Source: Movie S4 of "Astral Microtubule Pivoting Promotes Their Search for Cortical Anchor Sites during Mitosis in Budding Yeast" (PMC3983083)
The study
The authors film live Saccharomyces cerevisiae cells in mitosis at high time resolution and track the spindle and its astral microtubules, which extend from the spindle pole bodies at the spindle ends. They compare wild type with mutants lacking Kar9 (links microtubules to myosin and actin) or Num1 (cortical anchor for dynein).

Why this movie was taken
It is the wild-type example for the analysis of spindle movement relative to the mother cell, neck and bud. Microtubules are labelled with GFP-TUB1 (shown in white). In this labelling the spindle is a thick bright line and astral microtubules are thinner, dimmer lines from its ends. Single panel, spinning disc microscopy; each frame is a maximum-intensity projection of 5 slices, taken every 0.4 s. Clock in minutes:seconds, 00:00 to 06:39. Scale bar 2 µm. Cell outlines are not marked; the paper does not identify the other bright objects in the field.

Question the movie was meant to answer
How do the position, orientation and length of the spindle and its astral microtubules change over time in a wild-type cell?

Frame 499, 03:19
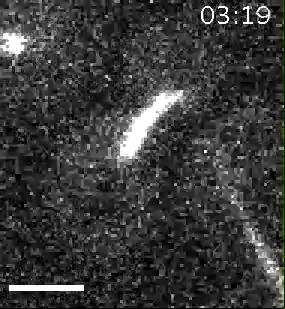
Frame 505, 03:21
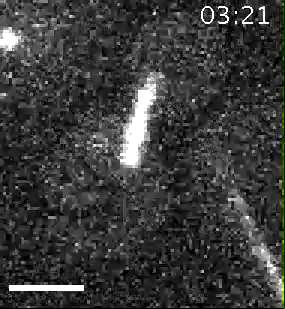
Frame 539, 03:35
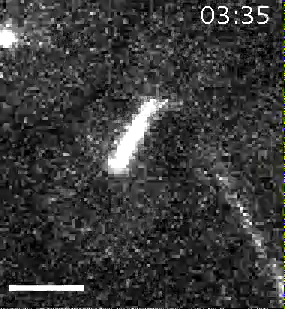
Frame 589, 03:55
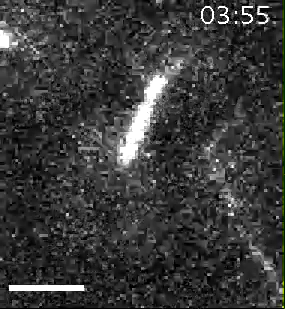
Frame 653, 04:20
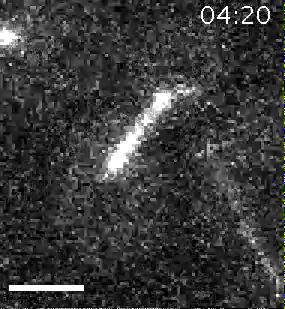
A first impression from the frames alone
The leading astral microtubule keeps returning to the same small region of far-side cortex next to the neck during anaphase. Seen: before elongation the settled bud-side microtubule lies on the near flank of the bud (about 1:38-2:20). After elongation starts, the sideways microtubule or bent tip repeatedly points to the far side and ends in roughly the same place: 3:19, 3:35, 4:20-4:46, 4:56-5:10, 6:03 and 6:16-6:20. It goes there even though the spindle changes length, angle and depth in the bud between visits, and it swings axial in between. Inference: one persistent cortical attachment or capture site near the neck, or a geometric trap where the wall meets the neck, could recapture successive microtubules. Repeated pulls there could also explain why the spindle overshoots the mother-bud axis to that side. The notes describe each visit separately and not as one recurring target. Reuse of a site would differ from search over a uniform cortex.

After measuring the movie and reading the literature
Microtubule revisits one bud side, no fixed spot
In one dividing yeast cell, the leading microtubule swung to the same side of the bud six times, but it measurably reached the wall in only three of them, at shifting points, so the film does not show that it returns to one fixed capture spot.

The claim was that the leading astral microtubule keeps returning to one small patch of bud cortex beside the neck, perhaps a lasting capture site. In this one cell, six listed excursions do go to the far side. Only three of the six leave separable signal at the bud wall, and one of those appears only after averaging.

What cannot be tested comes first. The frames are depth projections, the authors did not measure depth, and no anchor protein is labelled. Nothing here can show that two contacts are the same site.

What is seen: averaged frames reveal the bud as a nearly stationary disc of radius about 1.27 µm. Rim fluorescence finds the obvious near-flank microtubule at 2:00-2:30 and nothing on the far flank earlier. Far contacts occur at 4:20-4:48, faintly at 4:56-5:11, and diffusely at 6:10-6:30. At 3:19 and 6:01-6:04 the tip lies 0.6-1.0 µm inside the projected wall. Tips read by eye spread over about 1.5 µm of wall. Within the longest visit the contact shifts from about 44° to 60° and then rests at 63-70°. One near-flank contact also occurs at 5:54-6:01, so the microtubule does not go only to the far side.

Is the overlap of the three contacts special? In simulated pivoting inside a sphere, three far contacts fall within 15-16° of each other in about 11-31% of draws. That is no evidence of a fixed site, although three events give little power.

Two results go against a purely geometric account. The predicted side depends on the assumed pole: a 0.25 µm shift can lower the chance of three far contacts to 0.30-0.55. At the onset of four of six excursions the spindle also rotates 13-18° toward the far side, more than at random times. The visits were chosen partly for that look, so this is biased, but it leaves real pulling on that flank open.

In the other wild-type film the bud microtubule wanders over several sides, and in the num1Δ film it swings between up and right; both are visual comparisons only.

The source paper uses this cell in Figure 4 and plots tip distance from the neck, not position around the bud. It already proposes pivoting as a search for several anchors. Stable Num1 patches and cortical sliding are reported in PMC6080947. I favour ordinary pivoting and transient contact confined by bud shape (65%), then pulling at several contacts (25%), with one reused site unlikely (about 7%).

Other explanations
1. Pulling at several cortical contacts on that flank, with sliding (about 25%). For: tilt with 4 of 6 excursions, contact moving along the wall, multiple stable Num1 patches in wild type (PMC6080947). Against: no label; tilt test biased by how visits were chosen.
2. One persistent capture site that catches successive microtubules (about 7%). For: 3 of 3 far-flank rim contacts overlap at 50-60°. Against: 3 of 6 excursions show no separable contact, contact shifts within a visit, chance overlap 11-31%. With three contacts the test has little power, so it is unlikely but not excluded.
3. Artefact of drift, splice or projection (about 3%). The bud outline does not visibly move and no identical neighbours occur among decoded frames (every second frame only). Projection can still make different depths look like one place, and bleaching shortens late tips.

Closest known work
PMC3983083 (opened), nearest: same cell; reports pivoting, intermittent pulling and search for anchors. Left over: where around the bud this one cell's contacts fall, with three far-side contacts and no significant clustering.
PMC6080947 (opened, passages around search words): stable Num1 patches, dynein sliding along the bud cortex in wild type, and capture-shrinkage at a bud-tip Num1 patch in scs2/22Δ. Same: stable cortical sites that act on astral microtubules. Differs: labelled Num1, bud tip, mutant for the capture event.
PMC5584168 (not opened, abstract only): cortical dynein pulls astral microtubules in yeast.
Bud6 capture at the neck: only as cited in the source introduction.

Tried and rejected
Automatic circle fitting locked onto wrong edges; replaced by a fixed disc checked on rays. Geodesic tip tracking jumped between pole and tip; rough map only. Ray tracking of pole and microtubule was unstable for pole and tip; only its spindle angle was reused, with the bias noted. The rim kymograph was kept because it passed both controls. My first geometric model used one pole position per visit; testing other positions showed that the side preference depends on it, so I lowered the probability of geometry alone.

